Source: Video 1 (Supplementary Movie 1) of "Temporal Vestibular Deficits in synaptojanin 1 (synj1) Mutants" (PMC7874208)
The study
The authors rotate the head of zebrafish larvae, film the tail, and compare wild type larvae with mutants affecting hair-cell mechanotransduction (pcdh15a, lhfpl5a, lhfpl5b) or synaptic vesicle recycling (synj1).

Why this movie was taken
It illustrates the tracking method in one wild type larva about 5 days old. The head is fixed in agarose; trunk and pectoral fins are free in medium. In the dark, under infrared light, a platform rocks the larva between -75° and +75° (yaw) at 0.53 Hz. The infrared light pauses at the limit of rotation, giving a black frame that marks each cycle (1.84 s, 56 frames). ZebraZoom overlay: blue line, initial trunk axis (reference); green dots, points along the tail; red dot, tail end (not visible in the two frames checked). Tail angle is measured from the swim bladder centre to the tail tip. Gravity and liquid movement can also sway the tail passively. Recording was at 30 frames per second, up to about 42 s; playback speed and the meaning of the printed "1" are not stated. No scale given.

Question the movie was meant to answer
Does the tail move during head rotation, and if so, when and how, and does the tracking follow it?

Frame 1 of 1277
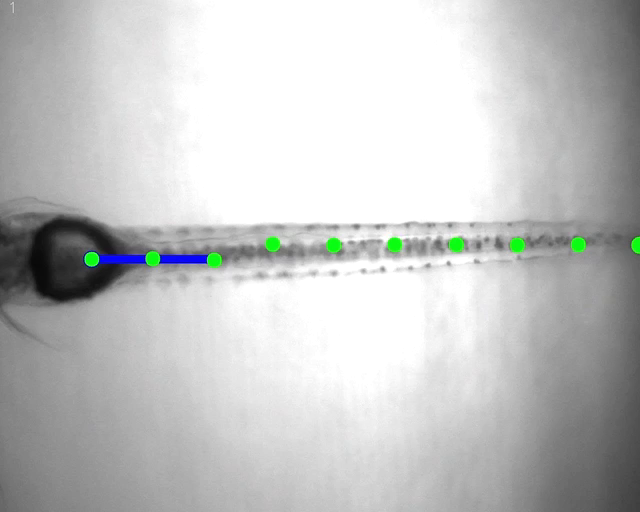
A zebrafish larva about five days old is held by its head, leaving the trunk and tail free to respond as the platform rocks. Head rotation should deflect the hair bundles of inner-ear hair cells and open their mechanotransduction channels. The cells then release glutamate at ribbon synapses onto vestibular afferents, which drive brainstem neurons that reach the spinal motor neurons. In other work on head-embedded larvae, a roll tilt bends the body toward the upper ear, through the tangential vestibular nucleus, reticulospinal neurons of the midbrain and slow posterior hypaxial muscle [PMC10006170]; vestibulospinal neurons may add to this. At this age the utricle, a gravity and acceleration sensor, is the main source, because the semicircular canals are not yet fully functional [PMC2941499]. Darkness removes vision, so the test is whether the tail bends in time with rotation. Passive sway from gravity or fluid remains an alternative.

Here the larva lies nearly straight behind its air-filled swim bladder, with pigment-cell rows running evenly along both flanks and the midline and no local curve that would suggest one-sided muscle contraction. The pectoral fins lie beside the swim bladder, one angled farther from the body. The sideways step between the third and fourth tracking points has no matching kink in the body, so it is a tracking offset. One still cannot distinguish rest from a pass through midline, and the tail tip is at or beyond the field edge.

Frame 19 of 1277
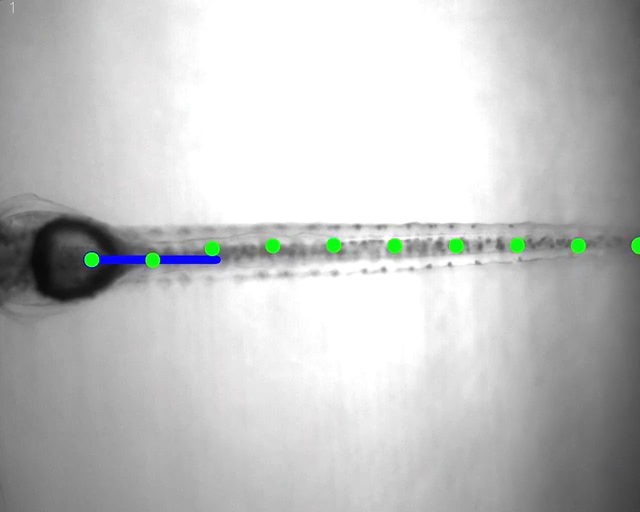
The larva folds one pectoral fin while its trunk stays still. The fin that stood away from the body is almost closed against the flank within about 0.1 s and remains there, while the opposite fin barely moves. Such quick closure probably reflects contraction of the fin's adductor muscle, driven by its own motor neurons, although a free fin is thin enough for moving liquid to push it shut.

The platform is probably still at rest for almost all of this time: the swim bladder barely shifts and the background light, which should change as the platform turns, stays constant until about 0.6 s. The fin fold therefore comes before rotation and is not a vestibular response to it. The axial muscles likewise produce no visible bend over these 0.6 s, as the pigment rows along both flanks keep their line, so the straight trunk is a resting baseline rather than a phase in which reflex or sway failed to move the tail. The third tracking point shifts toward the midline over an unmoved trunk, so that step is tracking error, not bending.

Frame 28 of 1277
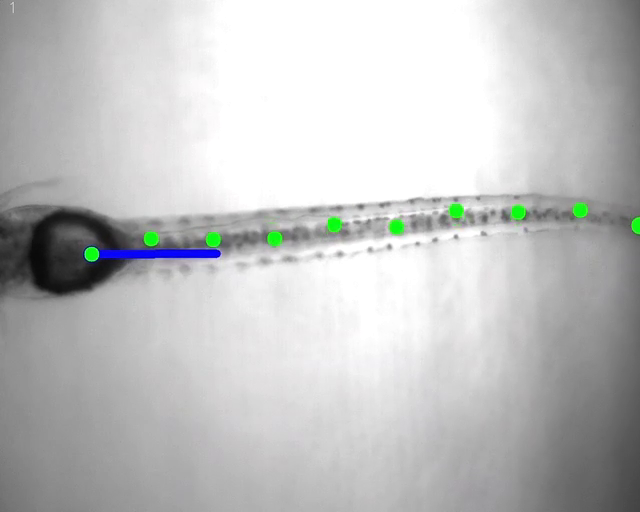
Rocking begins and the larva moves its fins and trunk almost with it. The background light and the swim bladder start to shift at about frames 19-22, and the swim bladder region sways to one side. Both pectoral fins swing out from the flanks, followed closely by a trunk bend toward that same side that begins just behind the swim bladder and grows mostly within about 0.1 s to nearly 6°. Probably the fin abductors contract while motor neurons on the concave side of the trunk drive the axial muscle. Sideways flow alone would not easily open two opposite fins at once, so this favours active movement, though gravity, buoyancy or fluid may add to the sway.

The tail curves back the other way, giving a shallow S. That fits a contraction travelling tailward, or a flexible tail lagging against water drag. Because the bend starts within about 0.2 s of rotation onset, a response to the rotation is more likely than a spontaneous movement, but one onset cannot separate reflex from sway.

The tracking points follow the bend but zigzag across a smooth body. Because the caudal tail curves back, an angle taken near the tip would understate the trunk bend.

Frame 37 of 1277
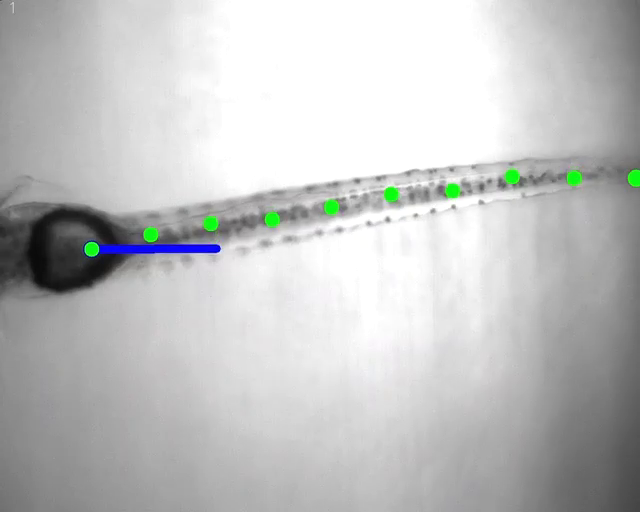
The larva deepens its trunk bend across the first marked rotation limit, so the movement now has a place in the rocking cycle. The caudal tail's counter-curve has nearly gone by 0.1 s, just before the dark frame, and the trunk then swings farther to the same side, roughly doubling its angle over 0.3 s. Axial muscle on the concave side probably keeps contracting. In other work, larval swimming alternates sides within tens of milliseconds, so this slow one-sided bend looks more postural.

Head tilt peaks at the limit, which could drive utricular hair cells and vestibulospinal neurons hard. But gravity's passive pull would peak there too, so one cycle cannot separate them. The visible pectoral fin folds and reopens with its tip trailing, suggesting active beating against water drag.

Tracking now follows the bend more smoothly, but its points on the dark frame have no larva beneath them and report no real tail angle.

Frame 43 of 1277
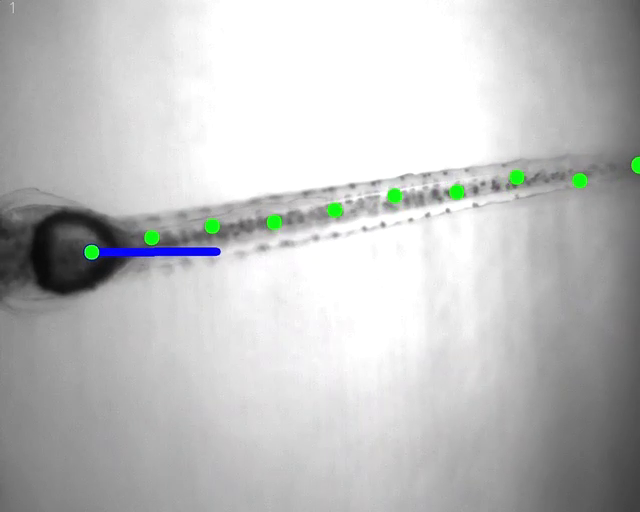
The larva holds its trunk bend for these 0.2 s, with an angle of about 9° that rises very little, so the fast swing has given way to a plateau. The bend stays just behind the swim bladder and the tail beyond it is nearly straight, without the side-to-side alternation of swimming. The axial muscle on the concave side is probably still contracting, as in a postural hold.

The timing is informative: the rotation limit is about a third of a second past, so the head should be returning toward midline and gravity's sideways pull weakening. A bend that persists fits sustained motor drive, though water drag and a slowly recoiling body could also delay its return.

The pectoral fin on the concave side folds back toward the flank while the opposite fin edges into view, so the fins keep moving while the trunk is steady.

The caudal tracking points jump across a smooth tail, and the last one exaggerates the change in angle.

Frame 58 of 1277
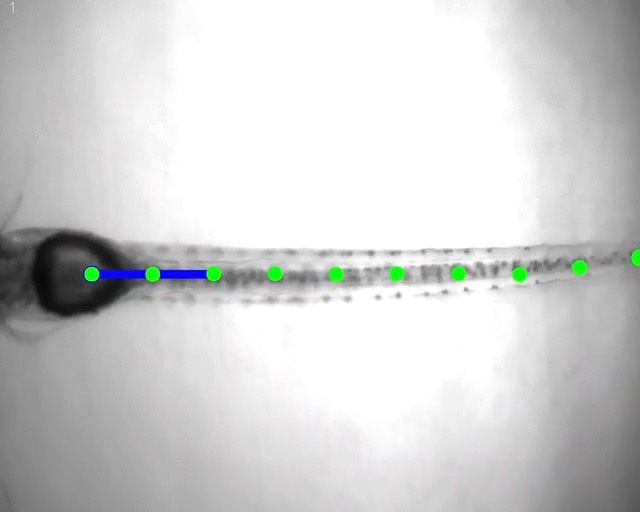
The larva first lets its postural bend go, then fires a brief swim-like burst. Over about 0.27 s the tail angle eases from 9° to roughly 6°, with the trunk straightening from the swim bladder backward, so drive to the concave-side axial muscle is probably fading as the head nears midline.

Within the next 0.13 s, the rostral trunk arches steeply to the same side while the caudal tail whips to the other, blurring in mid-tail. About 0.1 s later the body is almost straight. The rocking-rate bends change by at most about 24° per second, far slower than this, so it is active: probably spinal swimming circuits contracting opposite sides at different levels along the body. At 30 frames per second the beats cannot be counted, and vestibular or spontaneous triggering remains open.

The expected opposite limit is still about 0.1 s away, so the absence of a mirror-image bend does not yet argue for or against passive sway. One pectoral fin stands out again.

Tracking follows the burst and finds the tail end, but the tip angle reverses while the rostral trunk does not.

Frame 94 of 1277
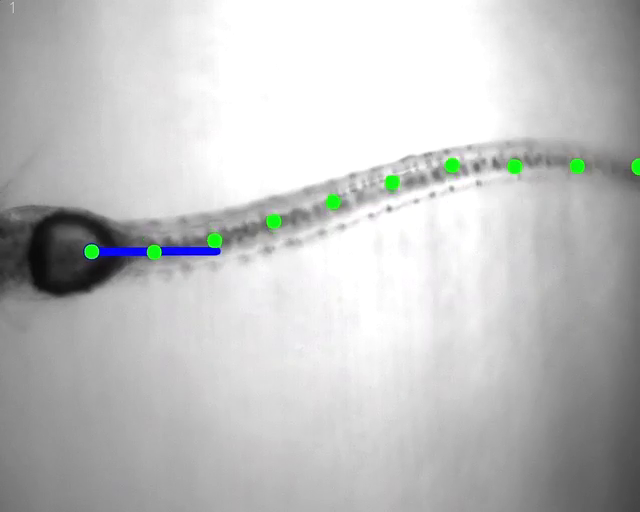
The larva makes a slow bend to the opposite side, then starts to swim before the next limit. Its trunk swings over at about the expected opposite limit, peaks at about 12° some 0.25 s after it and holds near 9-12° for roughly 0.3 s. It then relaxes from the swim bladder backward, so that the rostral trunk is already back over the midline while the caudal tail lies about 4° on the old side. Alternating utricular drive to left and right axial muscle could produce this slow bend, but gravity or fluid sway, lagging the rotation, shares its period.

From about 0.2 s before the marked limit the movement becomes too fast for the rocking. The caudal tail flicks outward to about 8°, crosses to the new side within 0.1 s, and the mid-trunk bends, straightens and then swings some 14° to the new side in another 0.1 s, ending in an S with the caudal tail curved back. Curvature that reverses at successive levels along the body fits a travelling wave from spinal swimming circuits, so this second crossing is a swim burst rather than a slow postural reversal.

Tracking follows the changes, though the caudal counter-curve makes the tip angle, about 9°, understate the 13° mid-trunk deflection.

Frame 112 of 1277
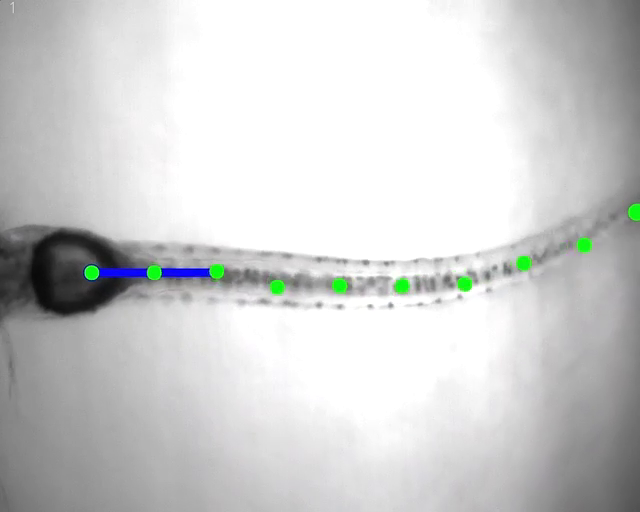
The larva keeps swimming across the marked limit and through most of the next half-cycle. At almost every sample its rostral trunk and caudal tail curve to opposite sides, and the curvature swaps within about 0.1 s. The strongest beat comes at 0.4 s, when the caudal tail curls out about 25° and the rostral trunk bows the other way. That reversed curvature fits a travelling wave, probably from spinal circuits alternating left and right motor neurons with a delay along the body. The rocking-rate bends are far too slow for these reversals, though 30 frames per second undersamples the beats.

By 0.5-0.6 s the beat subsides into a shallow S, about 6° at the tip, with one pectoral fin held out. Counting from the fast reversals before the limit, the burst has lasted nearly a second, and it replaces the slow bend the larva held after the previous marked limit. The first burst came late in the sweep after a marked limit, whereas this one began before such a limit, so two events do not yet show a fixed phase or vestibular triggering.

Tracking follows most shapes but misses the strongest curl, placing its last points in empty medium beyond the tail.

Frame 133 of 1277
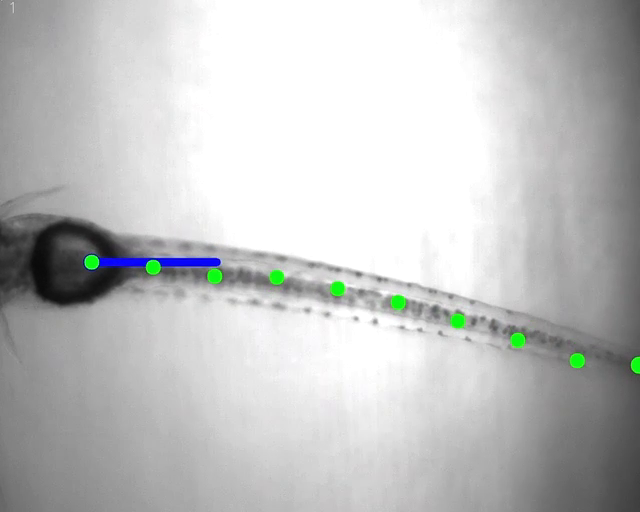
The larva leaves swimming and returns to a slow, held bend, this time toward the side opposite its last tail deflection. The rostral trunk turns first, while the caudal tail still curves the other way at 0.1 s. The tail then follows, smoothing the S into one bend that reaches about 13° by 0.37 s. It holds there briefly and eases to about 11°, with no further beats. Axial motor drive probably switched rostrally, with the flexible tail trailing against water drag.

The peak comes roughly 0.2-0.3 s after the expected opposite limit, repeating the timing and size of the previous cycle's bend. That recurrence makes a rotation-linked component more likely than chance, but lagged gravity or fluid sway would recur too.

Near the end, the trunk behind the swim bladder flattens before the tail, and both pectoral fins swing outward, perhaps as drive shifts again. Tracking follows the bend, though its caudal points finally drift toward the concave edge.

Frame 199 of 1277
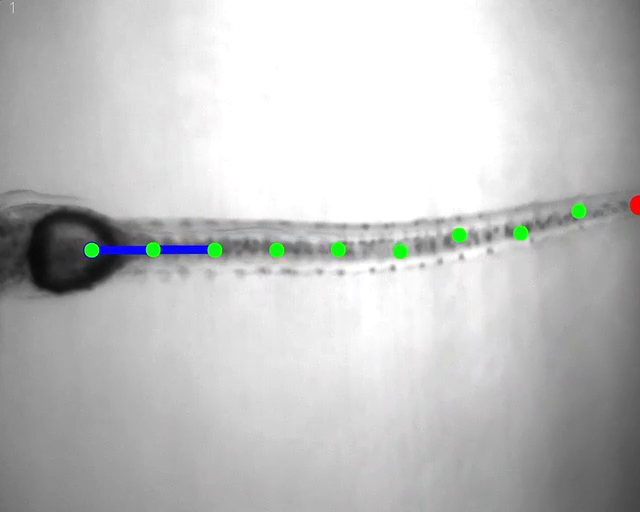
The larva alternates slow trunk bends at the rocking rate, with quick swim strokes inserted where they change over. Just before the marked limit the held bend is gone, the mid-trunk wavers from one side to the other, and the caudal tail then flips from about 5° on the old side to 8° on the new within 0.1 s. By 0.2-0.3 s after the limit the whole trunk lies on that side at 9-10°, matching the first cycle's bend in size and phase.

This bend relaxes rostrally first, and from about 0.65 s after the limit the body whips: the tail tip lies near midline, then 8° to one side, then 8° to the other, at 0.1 s intervals, with the rostral trunk bowed oppositely. One pectoral fin spreads, then the other. This is a swim burst lasting about 0.3-0.4 s, ending just after the opposite limit, and its onset falls at nearly the phase of the first burst.

A slow bend of 8-9° to the earlier side follows, consistent with alternating utricular drive, though lagged passive sway shares the period. At the next limit the rostral trunk arches over first, then the caudal tail crosses quickly while the trunk is nearly straight, probably another stroke.

Tracking captures the reversals, though its rostral points sometimes leave the midline.

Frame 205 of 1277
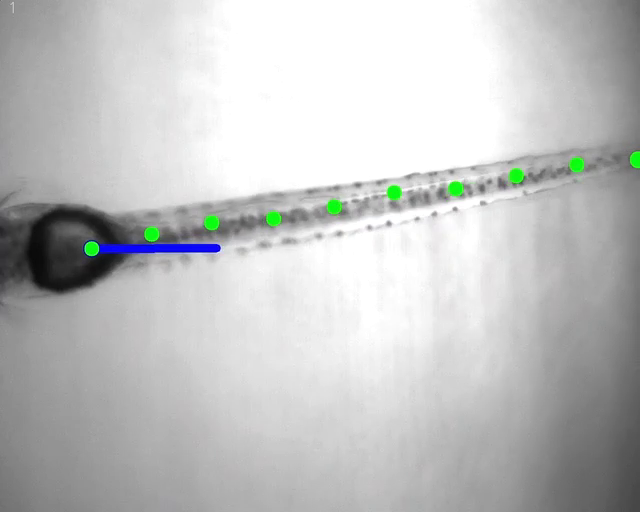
The larva throws its trunk into a new bend across the marked limit, on the side it has taken after earlier ones. Within about 0.2 s the trunk behind the swim bladder goes from nearly straight to about 9-10°, the tail angle doubles from roughly 4.6° to 9°, and the caudal curve flattens into a nearly straight tail. This is a third return to about 9° just after a marked limit.

If the rocking is smooth, gravity's sideways pull barely changes this close to the limit, and the swing averages about 40° per second against a peak of about 24° per second for the average rocking-rate bend. Its speed therefore favours axial muscle newly contracting, or opposing muscle relaxing, over sway alone. It could be the end of the quick tail crossing seen just before the limit, so a swim stroke may be part of it; lagging fluid and elastic recoil could also contribute.

At least one pectoral fin now stands out from the body, so fin posture at the limits probably reflects timing; its opening with the trunk bend suggests shared motor drive.

Tracking follows the bend but marks no tail end, and its arc on the dark frame is spurious, ending on the side opposite the real tail.

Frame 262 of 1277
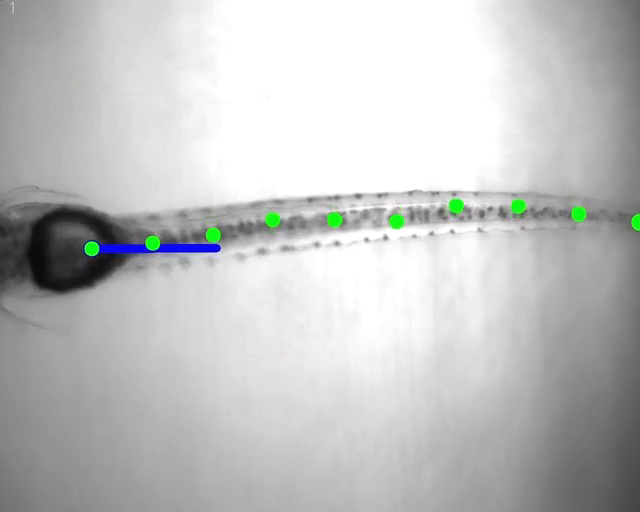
The larva holds its bend, swims briefly, then alternates slowly again. After the marked limit the whole trunk stays near 9-12° for roughly 0.3 s and relaxes rostrally first, while the caudal tail stays about 10° to the old side. From about 0.6-0.7 s after the limit the body reverses at every 0.1 s sample: the mid-trunk lies slightly to the new side, then 7° to the old, then 5° to the new, with the caudal tail opposite the rostral trunk each time. This is a swim burst of about 0.3-0.4 s, ending just after the opposite limit, and the third to occur in this part of the sweep. Rotation may therefore gate swimming.

The burst gives way to a smooth slow bend of 7-9° on the new side. Toward the next marked limit the trunk crosses back gradually, rostral trunk first and tail last. Motor drive probably switches sides rostrally, but a flexible tail dragged through fluid would also lag.

One full cycle after the 9° near-straight bend, at almost the same phase, the rostral trunk has reached about 7° but the caudal tail lags, giving a tip angle near 3°. Purely passive sway should repeat more closely under steady rocking, so this favours variable muscle drive.

One pectoral fin spreads widely during the burst, then folds. Tracking follows the reversals.

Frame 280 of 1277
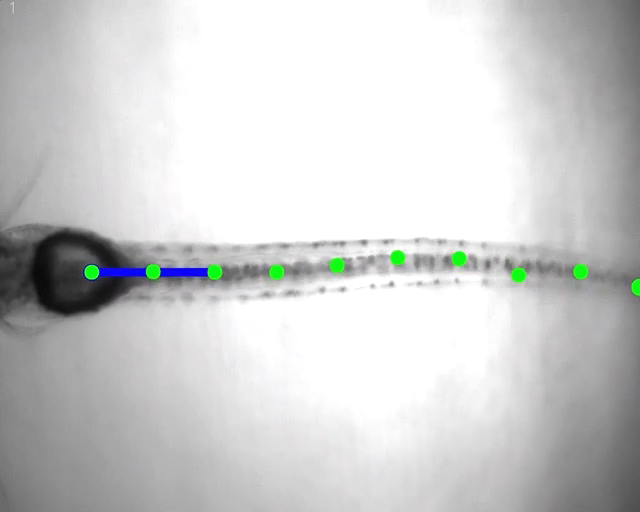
The larva completes a weak version of its usual post-limit bend, then releases it. The rostral trunk peaks at about 8°, only a little below earlier cycles, but the tail falls short: it uncurls until the body lies nearly straight from the swim bladder at about 4-5° some 0.3-0.4 s after the limit, against 7-9° in earlier cycles without a burst at similar phase. The small angle at frame 262 was therefore not just delay, which further supports variable muscle drive over steady passive sway.

The trunk then straightens rostrally first over 0.3 s, probably as motor drive fades. Within the last 0.1 s the mid-trunk bows toward the old side while the caudal tail flicks across to the new one. With the opposite limit nearly due, gravity's pull changes little, so this quick reversal suggests muscle, probably a swim beat beginning about 0.7 s after the marked limit, as in earlier cycles.

The pectoral fins move oppositely: one spreads on the side the tail leaves as the other folds, which fits the alternating fin drive of slow swimming, though sideways flow could contribute. Tracking follows the reversal, but zigzags caudally.

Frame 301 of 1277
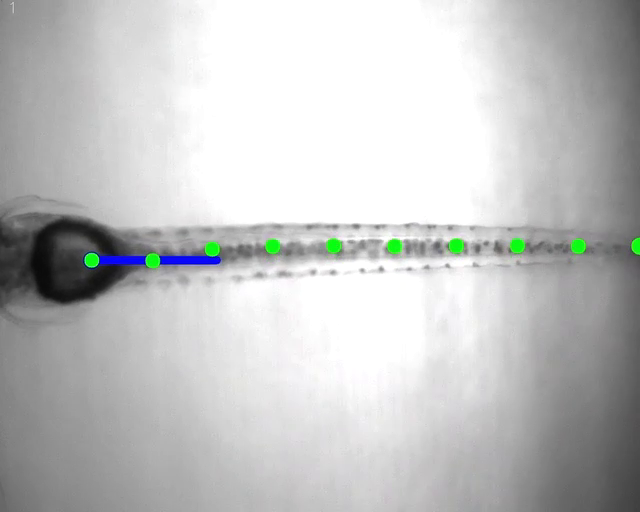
The larva breaks into a swim burst across the expected opposite limit, bearing out the beat suspected at frame 280. Within 0.1 s the rostral trunk arches to one side as the caudal tail crosses to the other, and the tail reverses at least twice more over 0.4 s. This again fits spinal circuits driving a travelling wave, though the beats are undersampled.

The rostral trunk mostly favours the side it usually takes after this limit, and the pectoral fin there is spread in most samples, but it folds and the opposite fin opens on the one beat that swings the other way. Each fin is out when the caudal tail lies to the opposite side, the alternation described for larval slow swimming [PMC3281131]. Probably a vestibular or steering bias is added to the swim rhythm.

The body is then nearly straight about 0.4-0.5 s after the limit, where earlier cycles held roughly 7-11°. Gravity alone would not abolish that bend, so this supports variable muscle drive. The burst begins before the limit and runs past it, as in the two preceding cycles.

Tracking follows the reversals; its final rostral step exaggerates a slight body tilt.

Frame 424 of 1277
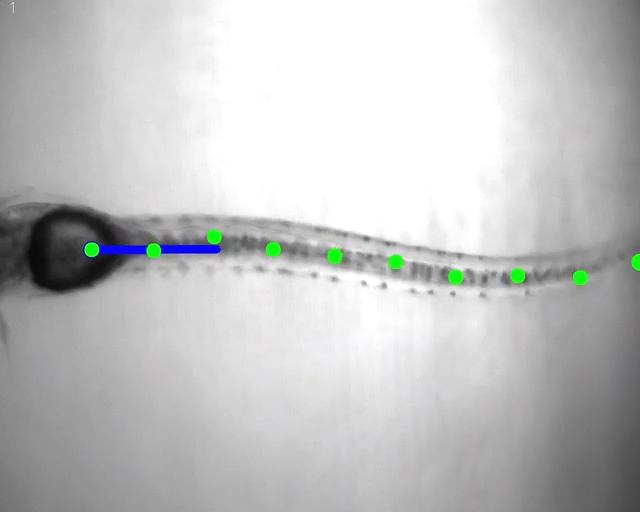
The larva runs through two full rocking cycles, and each repeats the same sequence: a slow bend, a swim burst, then a slow bend to the other side. About 0.2 s after each marked limit the rostral trunk and mid-trunk lie 9-10° to one side, with a caudal counter-curve that holds the tip at about 4-7°. The bend relaxes rostrally first while the caudal tail stays, or even swings out to about 10°.

From about 0.6 s after each limit the body then reverses at successive 0.1 s samples, rostral trunk and caudal tail on opposite sides, for roughly 0.5 s, ending just past the opposite limit with a mid-trunk swing of about 9-12° to the new side. These are swim bursts, now recurring in this part of every recent cycle, so rotation probably sets their timing. They spread the pectoral fin on the new side in the last strong beat. A calmer bend of about 7° follows and reverses rostrally first without beats, fitting utricular drive alternating between left and right axial muscle, although lagged passive sway shares the period.

At the end, just before a marked limit, the mid-tail remains on the old side and the body forms an S, whereas one cycle earlier it was crossing smoothly; a stroke may be starting.

Tracking follows the bends and beats, but caudal counter-curves shrink the tip angle, to 1-2° now.

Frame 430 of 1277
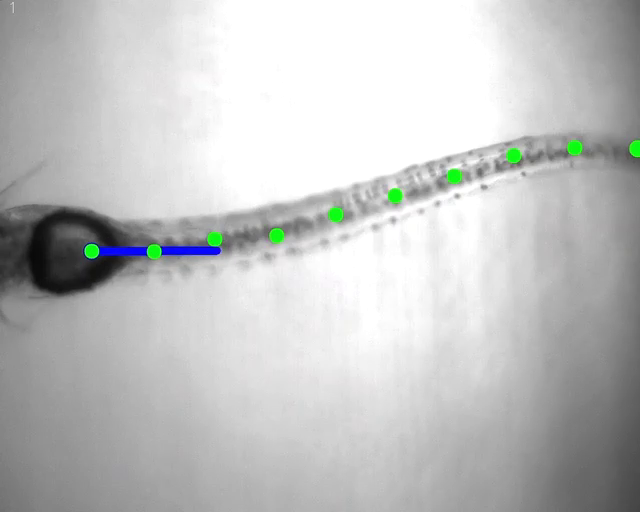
The larva's tail crosses rapidly to the side it usually takes after the marked limit. Just before the limit, the rostral trunk arched slightly toward that side while the mid-tail lay about 4° the other way and the caudal tail curved back. Within about 0.2 s, mostly hidden by the dark frame, the mid-tail swings some 16° and reaches 12-13°, with the rostral trunk at only about 5° and the caudal tail curved the other way. That is about 80° per second, more than three times the fastest change of the rocking-rate bends, and the mid-tail overshoots their usual 9-10°.

Axial muscle has therefore probably contracted strongly, most likely as a swim stroke travelling along the body on top of the usual post-limit bend. Gravity's sideways pull changes little this close to the limit, so sway alone is a poor explanation, although elastic recoil could add speed. The stroke means this deflection cannot be read as a larger postural bend.

The pectoral fin on the concave side opens with the swing.

Tracking gives a tip angle of about 10.6°, slightly reduced by the caudal counter-curve. The arc on the dark frame points the right way but cannot be verified.

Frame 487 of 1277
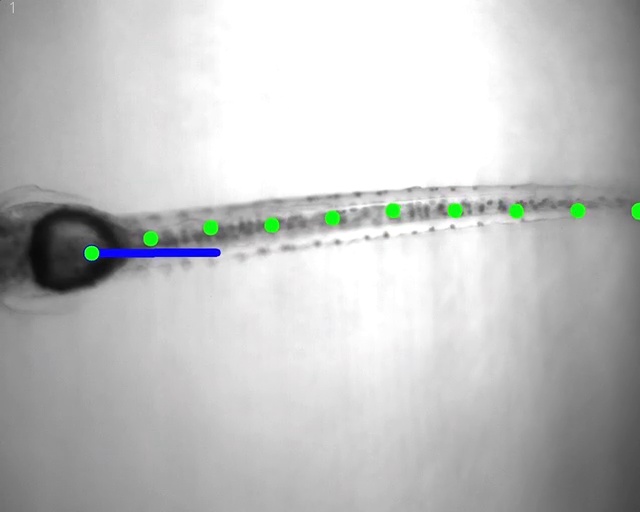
The larva finishes its stroke, settles into the slow bend, swims again, and then alternates slowly. About 0.2 s after the marked limit the caudal tail whips out to about 16° while the rostral trunk nearly straightens; 0.1 s later the body is a smooth 6-9° curve, the usual post-limit bend. From about 0.6 s after the limit a second burst begins: the mid-trunk rises, the rostral trunk turns over while the caudal tail swings out to about 9-10°, and at the opposite limit the tail lies about 11° on the new side. The curvature travels tailward, and the burst ends about 0.1 s later, so swimming occurs again in the same part of the sweep as in earlier cycles.

The bend that follows is only about 5-6° along the trunk, smaller than the 7-9° seen in most cycles, then reverses rostrally first and without beats. One cycle after the 10.6° stroke, at nearly the same phase, the tip angle is about 4.4° and the mid-trunk near 8°, close to the slow bends of other cycles. The rotation-linked bend is thus fairly steady, and the larger excursions come from swimming.

One pectoral fin spreads during the burst and both lie folded in the slow bend that follows. Tracking follows the reversals; caudal counter-curve again shrinks the tip angle.

